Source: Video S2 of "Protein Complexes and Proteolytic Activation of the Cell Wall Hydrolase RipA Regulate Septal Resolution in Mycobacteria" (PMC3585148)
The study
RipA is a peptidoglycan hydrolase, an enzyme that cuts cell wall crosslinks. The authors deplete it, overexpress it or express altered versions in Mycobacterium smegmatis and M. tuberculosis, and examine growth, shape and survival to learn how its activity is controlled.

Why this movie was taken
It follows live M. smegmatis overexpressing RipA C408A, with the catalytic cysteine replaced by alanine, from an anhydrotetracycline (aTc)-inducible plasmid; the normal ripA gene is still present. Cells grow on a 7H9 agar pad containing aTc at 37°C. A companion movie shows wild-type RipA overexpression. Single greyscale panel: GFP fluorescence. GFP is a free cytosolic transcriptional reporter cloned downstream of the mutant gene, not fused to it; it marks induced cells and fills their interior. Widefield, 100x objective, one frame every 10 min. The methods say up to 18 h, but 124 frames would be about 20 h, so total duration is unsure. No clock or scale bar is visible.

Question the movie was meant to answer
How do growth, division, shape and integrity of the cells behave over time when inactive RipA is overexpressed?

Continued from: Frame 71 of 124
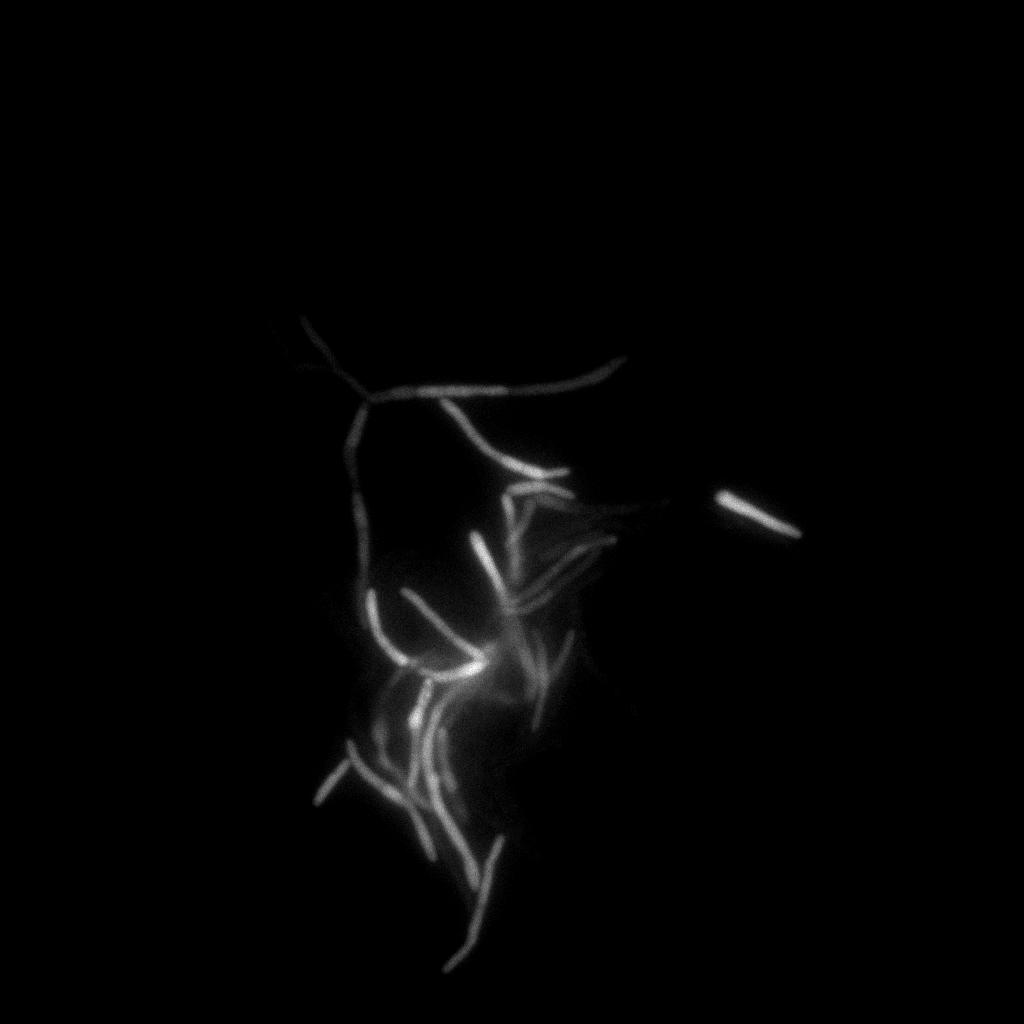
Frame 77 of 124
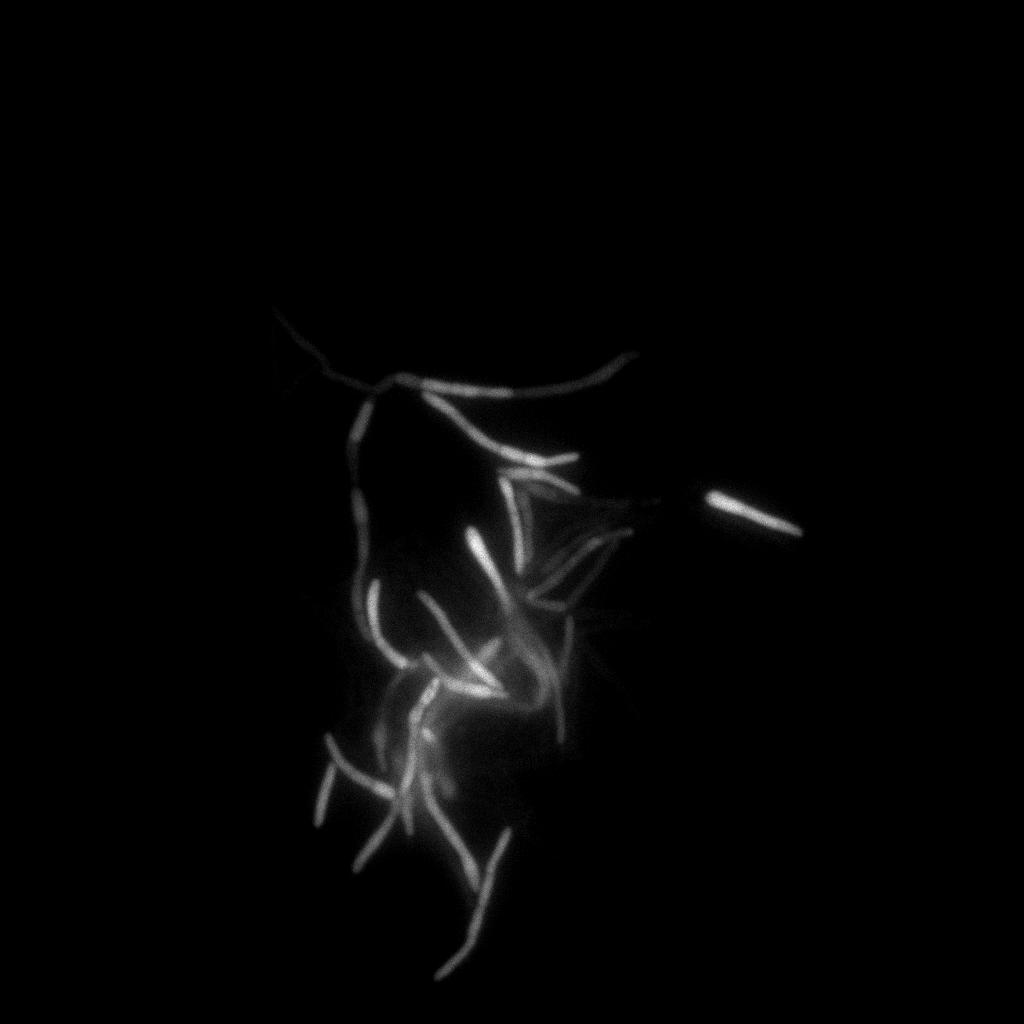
The colony keeps dividing while local damage probably continues among its stronger GFP expressers. In the lower cluster, the swollen stretch of a beaded cell brightens for about 40 min, then falls to its neighbours' level within one 10 min step but keeps its outline. Partial cytoplasmic leakage fits, but so does loss of an overlapping cell. Beside it, the long curved chain's upper part fades and vanishes over the last 20 min while its lower part stays bright. A septum may have protected that lower cell, though a snap out of focus is equally possible.

Septa still break: one dim cell in the middle folds midway through the interval, and the lower-left chain's tail swings sharply at the end. The isolated chain's distal tip lengthens by about a fifth, and its bright arm's inner end outgrows its hinge, consistent with polar growth.

The isolated bright cell elongates by only about a tenth, still unevenly wide. A central cell's free end now looks clubbed and brighter, suggesting disturbed wall shaping without evident lysis.

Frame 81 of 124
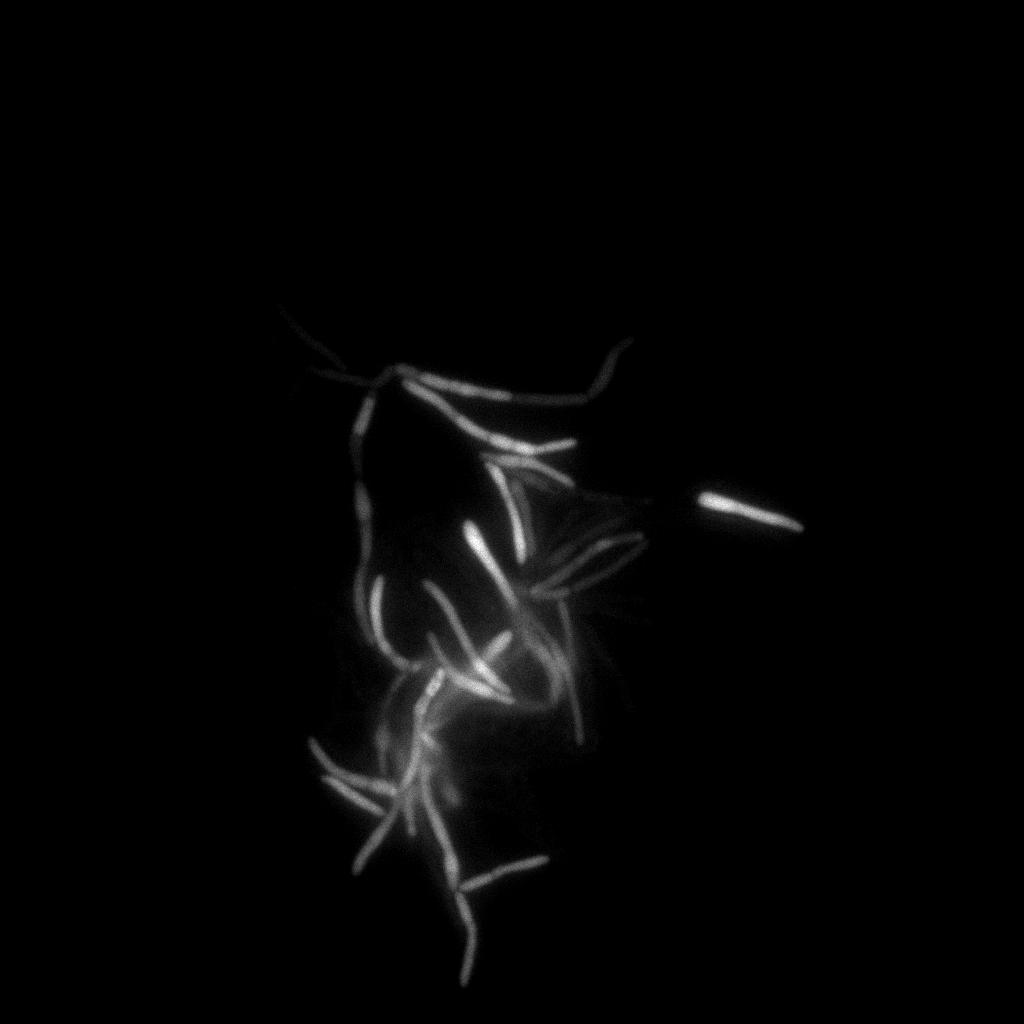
The cells spend this interval mainly separating, with no new clear loss of integrity. In the first 10 min the straight lower-edge chain breaks into an angle beside its neighbour's tip, opening a narrow dark gap, and one arm keeps pivoting outward more slowly. Stress probably tears the wall over a finished septum first, and growth or neighbours then push the joined sisters apart. About 20 min later, two dim stretches at opposite ends of the isolated upper chain give way within the same 10 min step. One becomes a sharp bend, while the other divides into two offset tips. The lower-left tail finally swings parallel to its partner, but at an existing hinge, so this is a mechanical rearrangement, not a new division.

The clubbed central cell and the isolated bright cell keep their GFP despite their broad ends, and the latter lengthens only about 5%. Visible deformation therefore does not lead at once to lysis, and excess inactive RipA still has not prevented daughter separation.

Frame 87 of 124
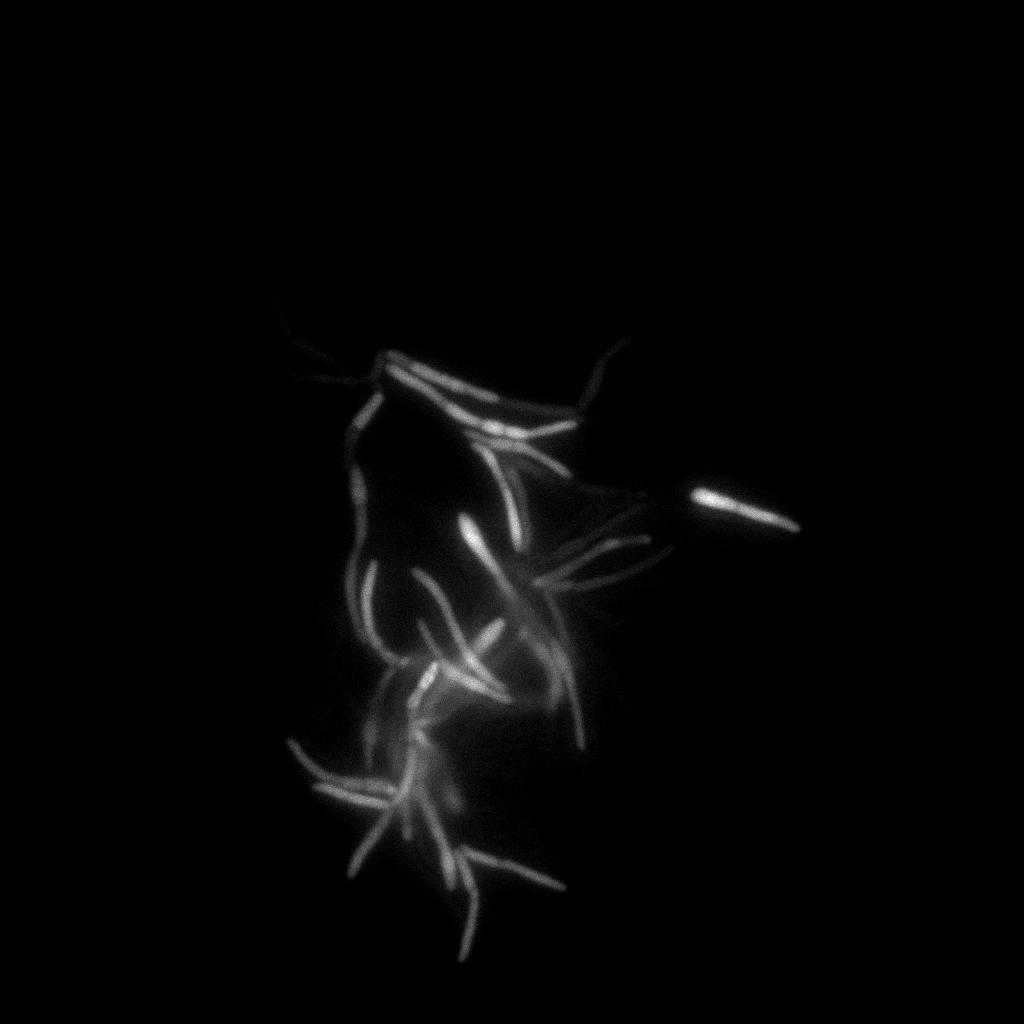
The colony again mostly separates and rearranges, with no clear new loss of integrity. At the lower edge, one 10 min step swings the outer arm through a wide angle and brings the two lower arms up beside the parent chain's blunt end. This suggests their remaining wall connection broke, letting the pair slide back as stored bending stress was released. On the colony's outer side, two dim cells that had met at their outer ends in a narrow loop part there gradually over the whole hour, as the lower one's tip creeps past the other. Steady pole growth sliding one cell along its neighbour explains this better than a sudden tear. Meanwhile, below the clubbed cell, a new end appears in the dim bundle, and the faint continuation of its curved lower stretch dims beyond the bend. A septal break is likely there, but defocus or leakage of that stretch cannot be excluded.

The clubbed cell's bulb looks slightly fuller and the isolated bright cell lengthens by only about 4%, yet both retain GFP. These strong expressers probably have misdirected or slowed wall growth, while their envelopes still hold.

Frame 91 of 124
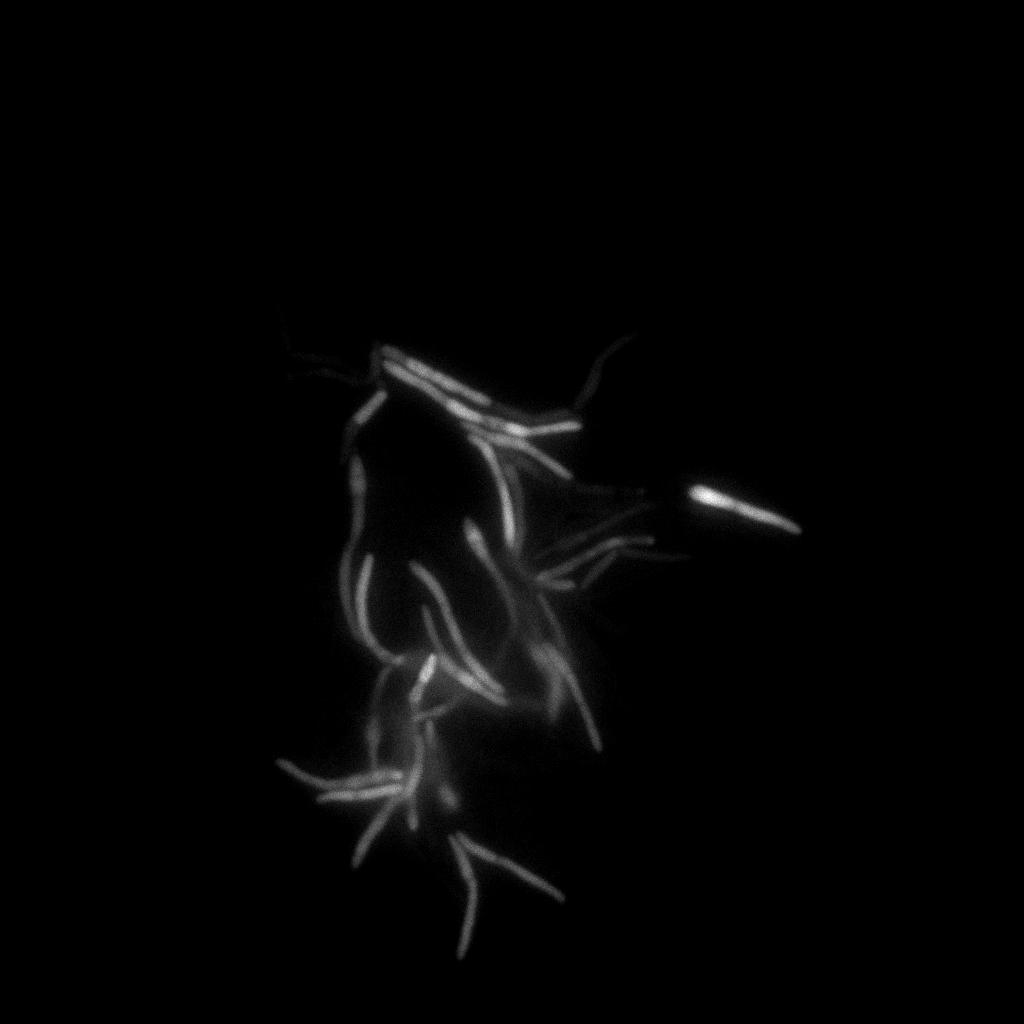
Loss of integrity resumes with the colony's largest single drop, and the clubbed cell then fails. Two fairly bright cells vanish within one shared 10 min step: the stubby cell crossing the colony's middle and the parent chain's blunt-ended arm. The whole colony's GFP falls by about 12% in that step. Defocus would mostly spread light rather than remove it, and faint traces remain where the stubby cell lay, so leakage is favoured; why both went together is unclear, and chain movement may have contributed.

About 2 h 20 min after its bulb was first noted, the clubbed cell's GFP falls sharply within the last 10 min step, leaving a dimmer cell that still has its bulb and tail. Its neighbours stay bright, so cytoplasm probably leaked through a breached membrane while most of the wall held. As in the first bulging cell, deformation long preceded failure, consistent with a weakened wall but not proof of one.

Separation continues: a dim cell on the colony's outer side breaks into a short stub and a displaced, sharply folded outer part in one step. The isolated bright cell lengthens by only about 4% but keeps its GFP.

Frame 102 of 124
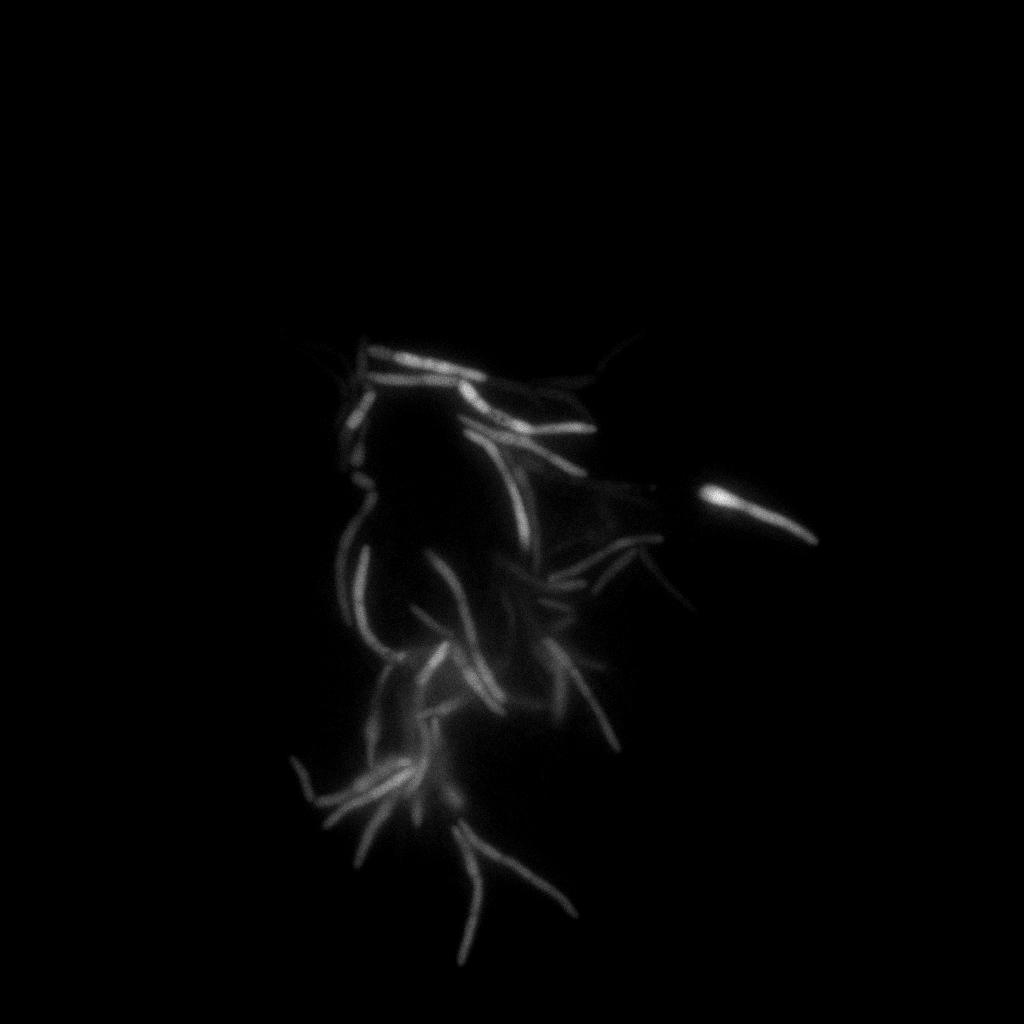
The colony finishes the loss seen at the last note and then separates in a late burst. The clubbed cell's bulb disappears in the step after its sharp drop, but a thin, faint curved thread remains where its tail lay. The partial leak therefore became nearly total, leaving a dim remnant of the tail or a neighbour it had covered.

In the isolated chain's long arm, which now runs down the colony's outer side, a dark gap then opens within a swollen stretch, while the signal on both sides persists. A very short compartment may have leaked between sealed septa, though a parted junction fits too. More than an hour later, the tip below the gap folds sharply, showing that another division there was complete.

In that same final 20 min, the long upper chain breaks into an angle beside its brightest segment, and the lower-left tail folds. A dim central cell had folded just before. Native RipA and other hydrolases probably still prepare these septa for mechanical breakage.

The isolated bright cell lengthens by under a tenth and keeps its GFP despite its bulb, so a misshapen wall can hold for hours.

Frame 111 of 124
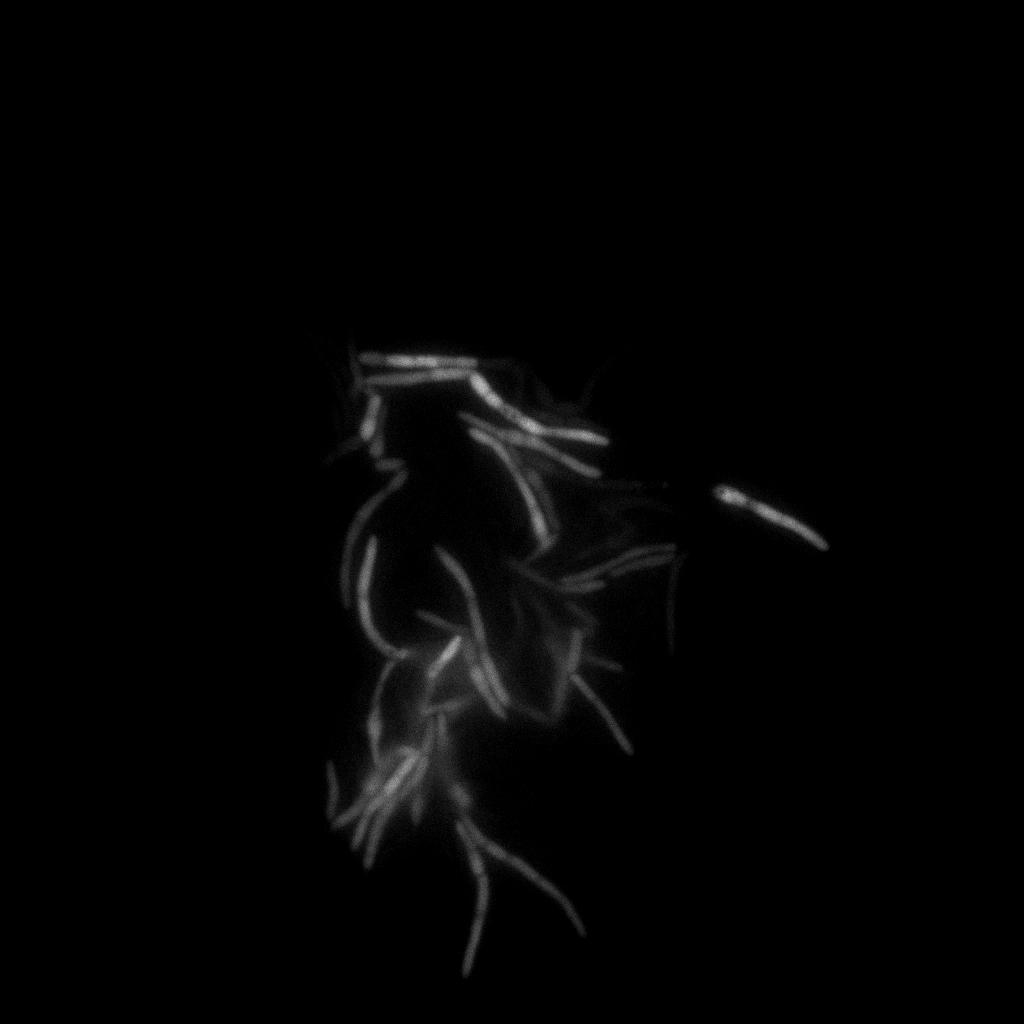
The isolated bright cell's bulb deflates in the first 10 min step. It loses about 40% of its GFP and narrows by roughly a quarter, the cell shortens by about 4%, and a dark gap appears between bulb and arm; the outer arm keeps its signal. Shrinkage together with GFP loss suggests that the bulb lost turgor and some cytoplasm through a brief breach. The loss then stops: over the next 80 min the bulb becomes mottled but holds most of its remaining signal. A resealed leak or retracted cytoplasm fits better than full lysis, and a septum or a plug of cytoplasm may shield the arm. The bulb had held its GFP for hours, again placing deformation well before failure. Weakened wall remains the likely link, although expression burden is not excluded.

Elsewhere septa keep breaking and sisters rearrange. On the colony's outer side, a short dim arm swings alongside its partner as their thin neighbour swings downward, probably at existing hinges. The lower central V then bends partway along its longer arm, consistent with a newly broken septum. In the last 20 min, the dim cell beside the bright curved one folds sharply near that cell's tip. The lower-edge arms lengthen by roughly 10%, so wall growth continues despite excess inactive RipA.

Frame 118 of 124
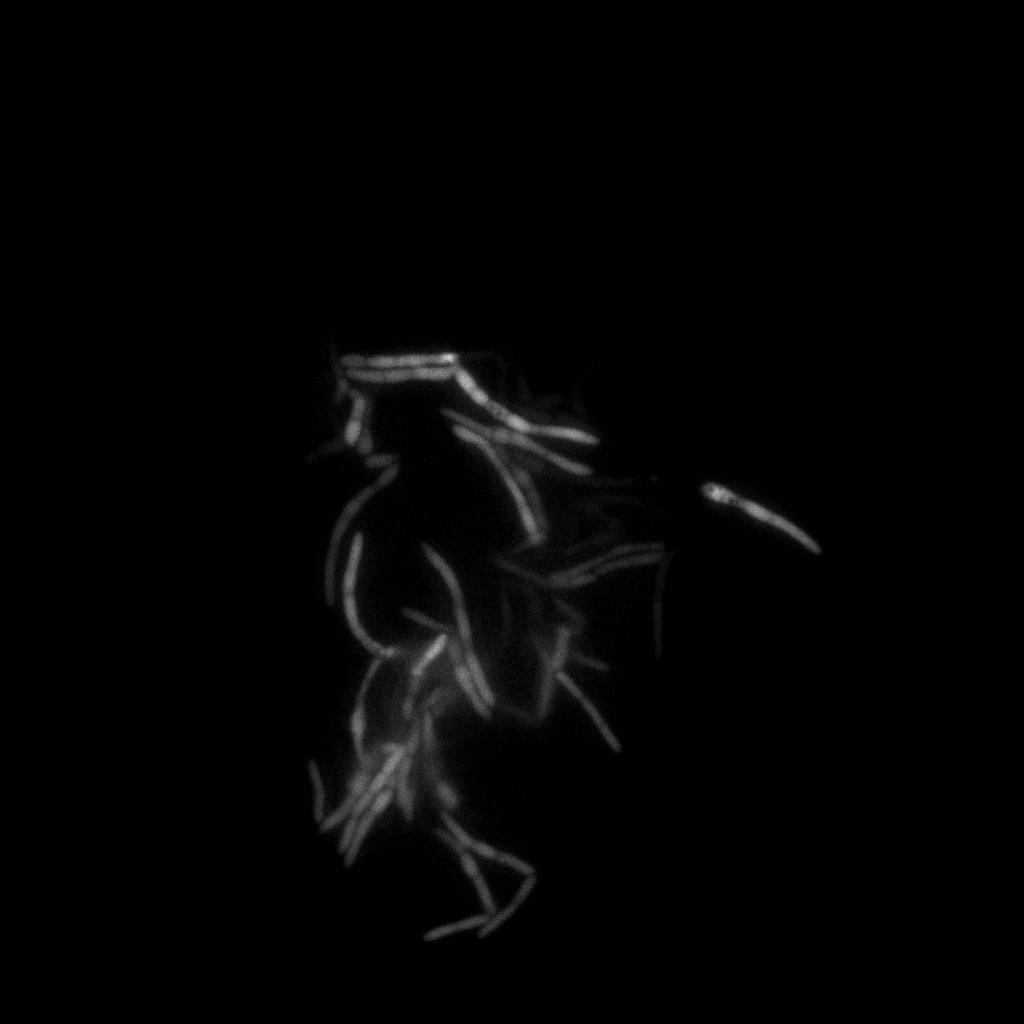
The growing cells finish separating at the colony's lower edge, where the two long arms fold sharply in consecutive 10 min steps. Each fold appears partway along a previously smooth arm, so each probably held a finished septum whose outer wall tore on one side. In the next 10 min, one arm's outer daughter swings further and comes up against its neighbour's hinge, then holds still. The near-coincidence may reflect sister lineages dividing in step, or one snap jolting the other. Native RipA and other hydrolases presumably still prepare these septa. In the centre, the dim cell crossing below the short bright one shifts and curves within 10 min, probably at an existing junction.

The isolated bulb stays mottled and loses no further GFP over about 70 min, while the cell lengthens by roughly 5%, about the slow pace it kept before its bulb deflated. The compartment that still elongates is therefore probably alive, which supports a resealed leak or retracted cytoplasm; GFP-excluding inclusions could also make the mottling. No new clear lysis appears.

